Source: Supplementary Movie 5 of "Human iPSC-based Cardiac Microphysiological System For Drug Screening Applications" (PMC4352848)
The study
The authors load cardiomyocytes made from human induced pluripotent stem cells into a microfluidic device, let them form a small 3D tissue, and test how drugs affect it, using motion in microscope movies as the readout.

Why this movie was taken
It is the no-drug recording paired with a later movie of tissue given isoproterenol (a β-adrenergic agonist). Tissue is in serum-free medium, at least 5 days after loading, with no drug yet. Transmitted-light (bright-field) movie, grey scale, no fluorescent marker. Single panel: the long central cell chamber holds the tissue; the comb-like rows above and below it are 2 µm wide microchannels connecting it to the two media channels (30–40 µm wide). No scale bar or clock is printed. The methods give 10–20 frames per second for drug tests; the exact rate and playback speed of this file are not stated. 400 frames.

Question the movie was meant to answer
What does the tissue do before any drug is added: does it move, and if so where, in which direction, how often and how regularly?

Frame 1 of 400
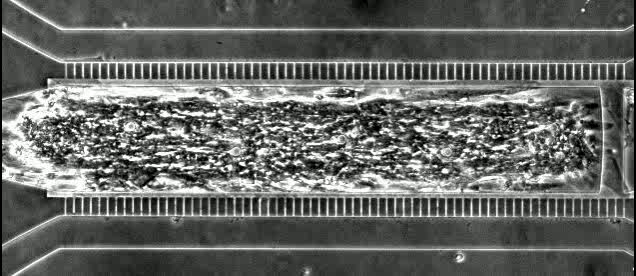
Human iPSC-derived cardiomyocytes have packed into a continuous small muscle that fills most of the central chamber. The medium channels on either side feed it through 2 µm microchannels, which are too narrow for cell bodies but let nutrients and drugs diffuse in, much as capillary walls do for heart muscle. Along the middle of the chamber the tissue has a streaky texture running lengthwise, suggesting that cells have elongated and aligned with the long walls. Toward both ends it is more granular and less clearly oriented. The few round, refractile bodies are probably loosely attached or dying cells.

iPSC-derived cardiomyocytes are known to be immature and to fire without a pacemaker, through membrane currents and calcium cycling. Gap junctions spread each action potential, calcium enters and triggers further release from internal stores, and sarcomeres shorten. If these cells are coupled and aligned, the tissue should shorten mainly lengthwise, in synchrony. This recording sets the resting rate and regularity against which isoproterenol, which raises cAMP and normally speeds beating, will be judged.

The tissue looks cohesive and is still undrugged, but one frame cannot show whether it is contracted, relaxed or beating at all.

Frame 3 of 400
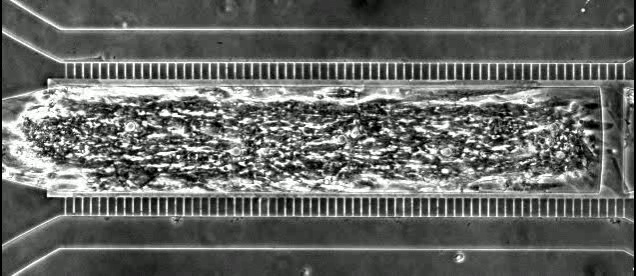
The muscle is shortening along its length, so the cells are probably in systole. In two frames the granular cells of the tapered end slide roughly 1 µm toward the middle of the chamber (taking the 30–40 µm medium channels as a scale), while streaks in the opposite half shift about 0.3 µm the other way, also toward the middle. Most of this comes in the first step, and the second is smaller. The far end itself hardly moves, so it may have finished its travel already or be held more firmly. The chamber walls and microchannels stay fixed, so the device has not shifted.

Motion toward the centre from both sides is what cross-bridges pulling along aligned cells would produce. The round body near the tapered end follows by only about 0.3 µm although its neighbours move more, as expected if it sits loosely on the surface or is not part of the contracting network. Nothing here reports calcium or voltage, and a single shortening does not yet show a rhythm.

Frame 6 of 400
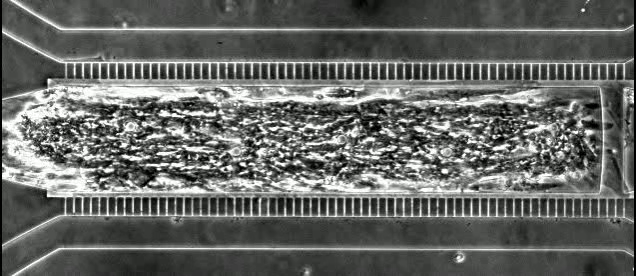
The muscle relaxes. Its two ends move back apart: the tapered end slides outward by about 2 µm and the far end by about 0.8 µm, so the tissue regains roughly 3 µm, or about 0.5% of its length. The return starts in the first step, is fastest in the second, and is still finishing in the third near the tapered end. Because both ends and the streaks between them return within these few frames, the cells are probably coupled electrically and mechanically.

Lengthening after shortening fits calcium being pumped back into the stores and out of the cell, cross-bridges letting go, and stretched matrix and anchored cells recoiling. The strain is small, so the muscle is probably working against firm attachments rather than shortening freely. If the file kept the 10–20 frames per second of the methods, three frames would last 0.15–0.3 s, plausible for relaxation. The round body again moves much less than its neighbours. A repeat is needed to show beating.

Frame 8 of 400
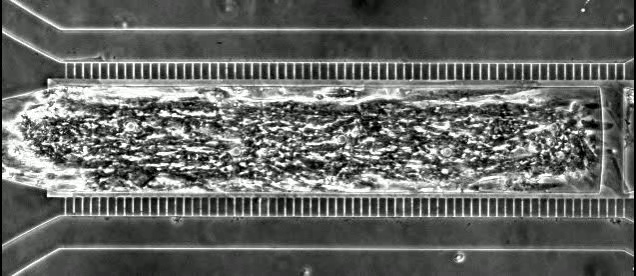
The muscle has almost come to rest. Both ends now hold their positions, and the far half of the tissue is still. Only the cells behind the tapered tip continue a slow creep of about 0.3 µm in the direction of their earlier recoil, so relaxation seems to have a fast phase followed by a weak, slow tail. Sheets of iPSC-derived cardiomyocytes also relax in a fast and then a slow phase, which has been linked to calcium removal by its pump and by the sodium-calcium exchanger (PMC7511828). Viscoelastic recoil of the surrounding matrix could give the same tail here.

This is therefore probably early diastole: most calcium cleared and few cross-bridges attached. Membrane currents could meanwhile be drifting the cells toward their next spontaneous action potential, but none of that is visible in transmitted light. No second contraction has been seen yet, so the rate is unknown.

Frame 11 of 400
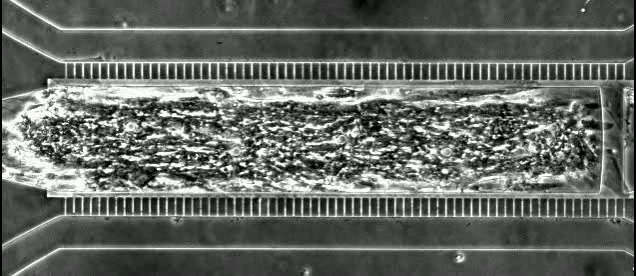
The muscle stays in diastole, with no new contraction over these three frames. Both ends hold their relaxed positions, and the streaks and granular cells keep their arrangement. Only the cells between the tapered tip and the round body still creep by about 0.2 µm, continuing the slow tail of recoil.

The near-stillness has now lasted about five frames, or roughly 0.25–0.5 s if the file kept the 10–20 frames per second of the methods. With the ends already apart, the lull is rest at relaxed length and not a held contraction. That no patch twitches alone is consistent with cells resting together, but it does not prove electrical coupling. The next contraction is needed to give a first interval.

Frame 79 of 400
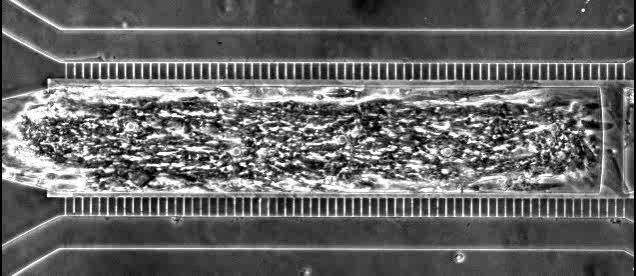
The muscle beats regularly and spontaneously. Contractions begin at about frames 12, 23, 33, 43, 54, 64 and 75, one every 10.5 frames, or about 57–115 beats per minute if the file kept the methods' 10–20 frames per second. In each, both ends draw toward the middle of the chamber, the tapered end by about 2 µm and the far end by about 1 µm, shortening the muscle by roughly 0.5%. That is the lengthwise direction expected of aligned cells, and the small strain suggests that the muscle pulls against firm attachments.

In the last beat the cells rest through 70–74, shorten abruptly at 75, stay short through 77 and have largely recoiled by 79. Calcium release driving fast cross-bridge formation, followed by calcium removal, would explain this course. The round body moves only about a third as far as the cells around it, so it is probably loosely attached.

The two ends start almost together. In the beat at 12, the far end reaches its peak first and the streaks nearer the middle about two frames later, so shortening may not peak everywhere at once. The resting pattern returns after every beat.

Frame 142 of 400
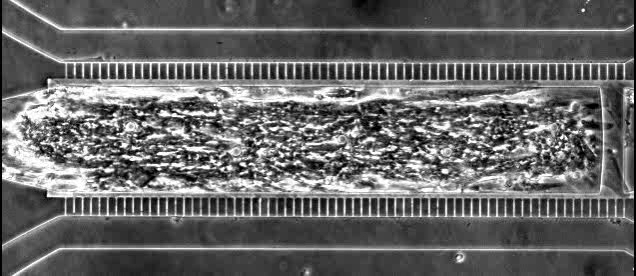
The muscle keeps the same rhythm of shortening and rest. Six contractions begin at about 86, 96, 106, 117, 127 and 138, so the 63 frames since the onset at 75 hold six cycles of 10.5 frames, with none missed and none extra. Its cells lie nearly still through 132–137. At 138 both ends jump toward the middle of the chamber, the shortened state lasts to about 140, and by 142 the cells have nearly regained their resting arrangement. Contraction and most of relaxation therefore take about four to five frames, followed by a rest of about six.

Such even firing without a stimulus suggests that one stable pacemaking region, or a well-coupled population, sets the pace, though the movie cannot tell which. Each beat shortens the tissue by nearly the same 3 µm, so contraction strength is as steady as timing. The recoil to the same arrangement, without creep or detachment, makes the tissue a stable baseline for isoproterenol. Where each beat starts cannot be resolved at this frame rate.

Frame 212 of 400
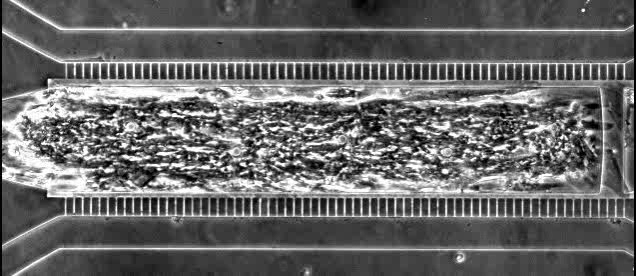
The muscle is still beating, and its pace has quickened slightly. Contractions begin at about 149, 158, 168, 178, 188, 198 and 208. From the beat at 149 on, six intervals in a row last about 9.3–10.1 frames, some 6% shorter than the earlier 10.5. A run of short intervals is more than one-frame timing error, so the spontaneous pacemaking probably drifted a little, as slow changes in membrane currents or calcium cycling could cause. Uneven image capture cannot be excluded, because the file carries no clock.

The beat itself has not changed. Cells rest through 205–207, both ends draw toward the middle of the chamber at 208, and by 212 they have nearly returned. Frames 142 and 212 each fall four frames after an onset and look much alike, so the cells contract and recoil to the same arrangement, with shortening still near 3 µm and no visible remodelling or detachment. The faster pace is taken mainly from rest, because the short state remains brief.

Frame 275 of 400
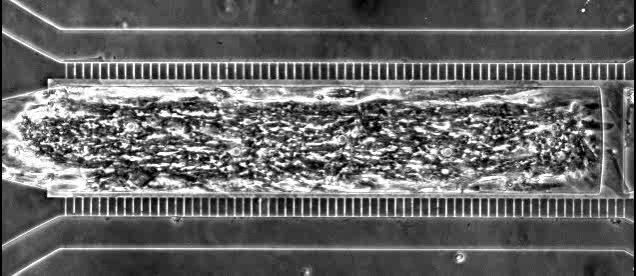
The muscle is still beating at its undrugged baseline, and the slightly faster pace has not lasted. Contractions begin at about 217, 228, 239, 249, 261 and 271. Their intervals lengthen from about 9.9 frames at the start to an average near 10.8 over the last four. The pace therefore drifted a few percent faster and then slower, a gentle wander typical of cells that pace themselves, with no missed or extra beat.

The cells rest through 265–270, the ends draw toward the middle of the chamber at 271, stay drawn in through 274 and are recoiling at 275. Frame 275 closely matches 212, also taken four frames after an onset, so the muscle returns toward the same resting length each time, without visible remodelling or detachment. The shortening stays near 3 µm, so the change in pace brings no visible change in strength.

Rest still takes more of each cycle than the shortened state, leaving time for calcium to be cleared before the next beat. The site where each beat starts remains unresolved.

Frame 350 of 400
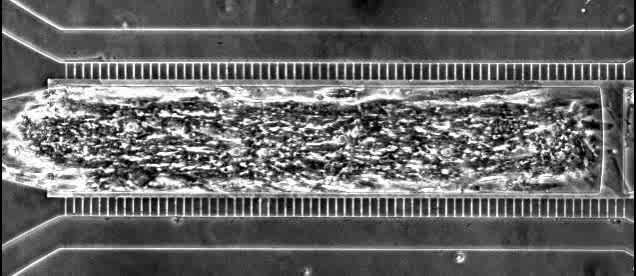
The muscle is still firing spontaneously, and its undrugged state has not visibly changed. Contractions begin at about 282, 293, 304, 314, 325, 335 and 346: seven beats in the 75 frames since 271, or one every 10.7 frames. That is slightly slower than at the start but within the drift seen before, and about 56–112 beats per minute at the methods' 10–20 frames per second.

Through 340–345 the cells lie nearly still. At 346 both ends draw toward the middle of the chamber, the tapered end again by about 2 µm and the far end by about 1 µm. By 350 the ends are back at their resting positions, only the slow tail of recoil remaining near the tapered tip. Shortening quickly and recoiling to the same place is what an anchored, elastic tissue would do, and there is no creep or detachment.

The several still frames before 346 suggest that the cells have time to clear calcium before firing again. This diastole is the part of the cycle that faster beating under isoproterenol could most readily shorten.

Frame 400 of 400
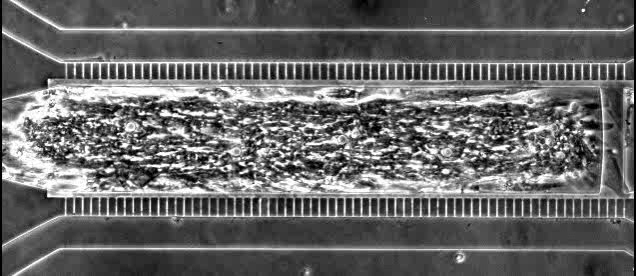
The muscle completes four more beats, starting at about 357, 367, 378 and 388, and begins another at 399, so the recording ends in contraction and not at rest. In the beat at 388 both ends draw toward the middle of the chamber, reach their full travel by 389 and slip back through 391–392. They are home by 393, and the cells rest until 398. At 399–400 the tapered end again moves inward by about 2 µm and the far end by nearly 1 µm. Shortening takes about one to two frames and the return about three to four, as expected if calcium release outpaces its removal by pumps and exchangers.

The interval averages 10.7 frames, the same as in the previous stretch, so the late rhythm is steady. Frame 350 resembles 393–396 because both show the relaxed muscle.

The resting pattern still matches that of the opening frames, and the shortening per beat has not declined, so the tissue shows no visible fatigue, creep or detachment. The round body continues to move less than its neighbours. Direction is lengthwise toward the middle; the site of initiation remains unresolved.

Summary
Human iPSC-derived cardiomyocytes form one continuous muscle that beats spontaneously throughout the undrugged recording. Known physiology explains the cycle: membrane currents trigger an action potential, calcium entry releases stored calcium, cross-bridges shorten sarcomeres, and calcium removal lets the cells relengthen. None of these molecular steps is visible here. The first contraction is already under way at frame 1, and 38 more begin by frame 399, so the movie ends in systole. In each beat both ends draw toward the middle of the chamber, the tapered end by about 2 µm and the far end by about 1 µm, taking the 30–40 µm medium channels as a scale. The muscle shortens by about 3 µm, or 0.5% of its length, varying by only about 3% between beats. Shortening takes one to two frames, the shortened state lasts about 3.4 frames at half height, and most of the remaining seven are rest. The resting pattern returns each time, without creep or detachment, so the tissue offers a stable baseline.

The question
Largely yes. The tissue moves before drug, along its whole length, while the walls stay fixed. Direction is mainly lengthwise: both halves converge on a central zone that moves little, with a smaller sideways shift near the tapered end. It beats once per 10.5 frames (standard deviation 0.4, range 9.3–11.7), with no missed or extra beats. At the methods' 10–20 frames per second that is about 57–115 beats per minute; the true rate depends on the unstated frame rate. Pace wanders slightly: about 10.5 frames early, near 9.9 around frames 150–215, near 10.8 around 230–300, then about 10.6–10.7. In the paired recording after isoproterenol the same chamber beats every 4.7 frames, 2.2 times faster if the frame rates match. That fits the roughly doubled rate reported for pacemaking iPSC-derived cardiomyocytes given 1 µM isoproterenol (PMC8245366). Where each beat starts, and how fast it conducts, remain unresolved.

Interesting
First, the tissue shortens very little, and the round body near the tapered end moves only about a third as far as the cells around it. The muscle may contract nearly isometrically against its attachments, with the round body loosely held. I am confident of the motion, less of the cause. Weakening adhesion or softening the walls should increase shortening.

Second, the ends and the interior do not peak together. Both ends begin within about a tenth of a frame of each other and travel fully within a frame, whereas cells nearer the middle peak about two frames later, when the ends are already slipping back. Late-activated cells may be stretching the ends, or the ends may simply be less loaded and shorten faster. The timing repeats over the beats, but the cause is a guess. Calcium or voltage imaging at 100 frames per second or more would separate conduction from mechanics.

Third, the slow wander of pace, about 5% either way, comes in runs of beats and not at random. Drifting pacemaker currents, temperature or medium could cause it, as could uneven image capture. Another undrugged recording from this study, made before verapamil, wanders more, so a drug effect of this size could not be trusted from one short movie. Longer, timestamped recordings with temperature control and blockers of the funny current or calcium release would help.

